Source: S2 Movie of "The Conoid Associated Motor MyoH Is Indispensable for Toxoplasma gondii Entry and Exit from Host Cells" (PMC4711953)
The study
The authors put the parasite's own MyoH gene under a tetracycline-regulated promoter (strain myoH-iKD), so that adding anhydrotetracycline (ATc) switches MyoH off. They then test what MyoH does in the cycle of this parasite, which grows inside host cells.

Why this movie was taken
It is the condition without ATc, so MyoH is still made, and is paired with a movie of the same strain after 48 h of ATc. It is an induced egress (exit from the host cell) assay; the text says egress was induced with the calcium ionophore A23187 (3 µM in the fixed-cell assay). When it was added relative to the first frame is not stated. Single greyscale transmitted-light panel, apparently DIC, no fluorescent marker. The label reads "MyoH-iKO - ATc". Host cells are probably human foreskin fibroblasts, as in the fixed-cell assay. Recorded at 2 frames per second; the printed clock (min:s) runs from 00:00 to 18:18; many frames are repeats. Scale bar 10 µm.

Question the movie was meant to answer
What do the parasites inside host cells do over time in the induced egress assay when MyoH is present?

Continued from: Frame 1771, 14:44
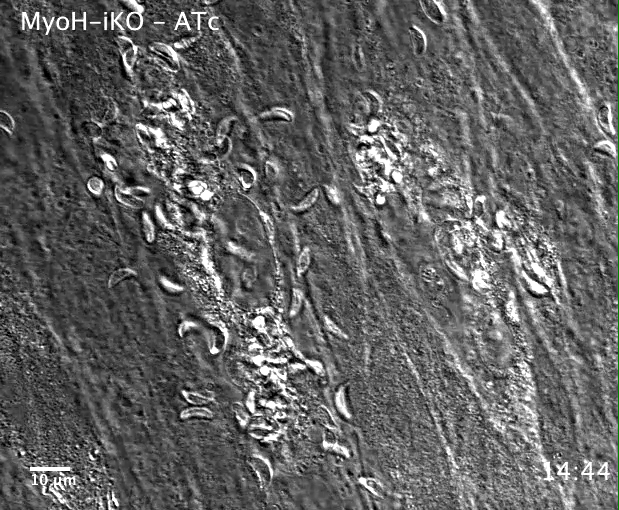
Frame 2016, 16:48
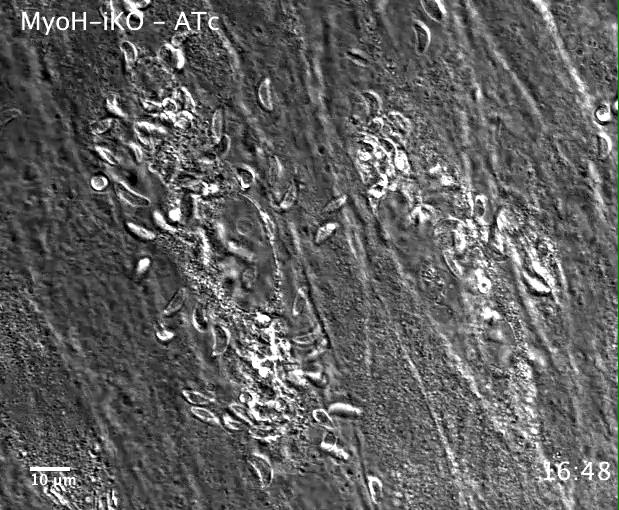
Egress continues at a low rate, while most MyoH-expressing tachyzoites already outside now turn rather than travel. The lower group releases a parasite toward the outlying pair by 15:26, and another crescent emerges at its nucleus-end margin only by 16:48. A blurred body appears across the lower part of the host nucleus by 16:28, probably another parasite slipping over or under it.

Among the escapees, one beside the nucleus creeps about 9 µm by 15:26 (0.2 µm/s), then mainly pivots. Its neighbours bend, tip end-on and lie down again near the same spots. They can still move, so weak traction or fading stimulation remains likelier than death. The round body among the upper group's escapees has stayed round since 12:12, making a rounded-up, perhaps damaged parasite likelier than one standing on a pole.

In the neighbouring cell, the upper cluster loosens and bodies extend from the lower cluster along granular cytoplasm by 16:48. The upper cluster is now stirring more than at any earlier time, while movement in the first cell has declined, so its parasites run on a later schedule. Its vacuoles have therefore probably opened, though no further clear exit from that cell is seen.

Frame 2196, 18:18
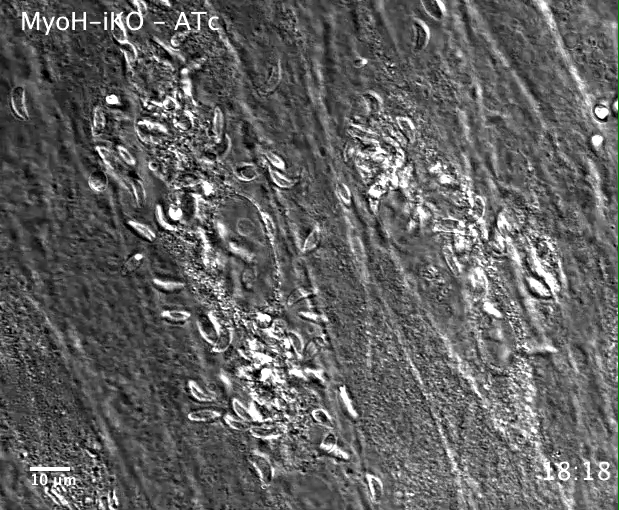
MyoH-expressing tachyzoites are still motile at the end, but they mostly turn in place while egress trickles on. The neighbouring cell shows another possible exit: a slender parasite projects from its granular margin by 17:18, then barely advances, perhaps held at the host surface.

Beside the first host's nucleus, escapees cross, curl and separate within a few micrometres. Others along that cell switch between lying flat and standing end-on, and one makes a late step of about 5 µm after 18:02 (0.3 µm/s). Motor activity therefore persists with little net travel, again fitting weak traction or fading stimulation. Upright twirling on the posterior end is also a normal gliding mode on flat surfaces (PMC3906025), so standing end-on need not mean that a parasite is failing. The long-round body among the upper group's escapees now looks softer and slightly oval, so attachment by a pole becomes possible again.

Many parasites still occupy the lower group and neighbouring cell. With MyoH present, tachyzoites activated, left in a staggered stream and sometimes glided, but did not all disperse within 18 minutes. MyoH's own contribution requires the paired +ATc movie.

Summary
*Toxoplasma* tachyzoites multiply inside vacuoles and stay nearly immobile until a calcium rise triggers egress. In other work, calcium drives microneme secretion. PLP1 then helps parasites leave the vacuole (PMC5943054), and actomyosin pulls secreted adhesins rearward so the parasite glides, with MyoH starting that movement at the conoid and MyoA taking over along the pellicle (PMC6372287).

Here the parasites stayed packed through 02:36. From about 03:12 the lower group stirred, the first body appeared in the neighbouring cell by 03:18, and the upper group followed about 12 s after the lower. One part of the neighbouring cell came apart by 04:20; its upper cluster probably joined only from about 04:40. This fits a shared trigger with separate thresholds. Parasites left singly from several sides while the host cytoplasm turned granular. The area they occupied outside the first cell's groups grew fastest up to about 07:20, more slowly to about 11:50, then stopped growing. A few glided fast: over 20 µm at more than 2 µm/s (06:58–07:08) and about 22 µm at 1.2 µm/s (07:58–08:16). Most moved in short bursts, then turned, curled or stood end-on. By 18:18 escapees surrounded the first host cell, but many parasites remained in the lower group and in the neighbouring cell, which released few (the clearest at about 09:14–09:24).

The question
With MyoH present, intracellular parasites become motile, lose their packed arrangement, leave their host cell and can glide away. The movie answers this clearly for activation and exit from the first host cell: compare 00:00 (packed), 03:48 (activated), 07:08 (several outside) and 11:28 (many outside). It answers only partly for complete egress and dispersal, because at 18:18 many parasites remain and most escapees have travelled little. Vacuole and host membrane rupture are inferred, not resolved, and the delay before egress cannot be measured because the time of ionophore addition is unknown. The movie alone cannot show that MyoH is required. In the paired +ATc movie the main vacuole region also changes texture by 2–3 minutes but then stays compact and largely keeps its arrangement, which fits a need for MyoH in leaving rather than in the first response; that is one field only.

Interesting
1. Escapees often pivot, curl or stand end-on instead of travelling. Motor activity may outlast productive traction, or stimulation may fade; but twirling upright on the posterior end is also a normal gliding mode on flat surfaces (PMC3906025). The behaviour is clear, the cause uncertain. Imaging a calcium reporter, an apical marker and traction forces together would separate these.

2. Two clusters in the neighbouring cell run on different schedules. One loses its packing within about a minute of the first cell's, while the upper one starts more than a minute later, sends out its clearest parasite only at about 09:14 and stirs most at about 14–16 minutes. Its vacuole or host cortex may resist rupture, or its parasites may differ in stage or secretion. The delay is clear, but only two cells are compared. Vacuole-membrane and host-membrane markers, with a permeability dye, would show which barrier holds.

3. Successive parasites leave the lower group from nearly the same place (about 08:48–10:16), suggesting that one breach or path serves several parasites, although the group also opens elsewhere. I am moderately confident in the shared route; no opening is resolved. Fast three-dimensional imaging of labelled host membrane could test it, and laser-made openings could show whether parasites use existing holes.

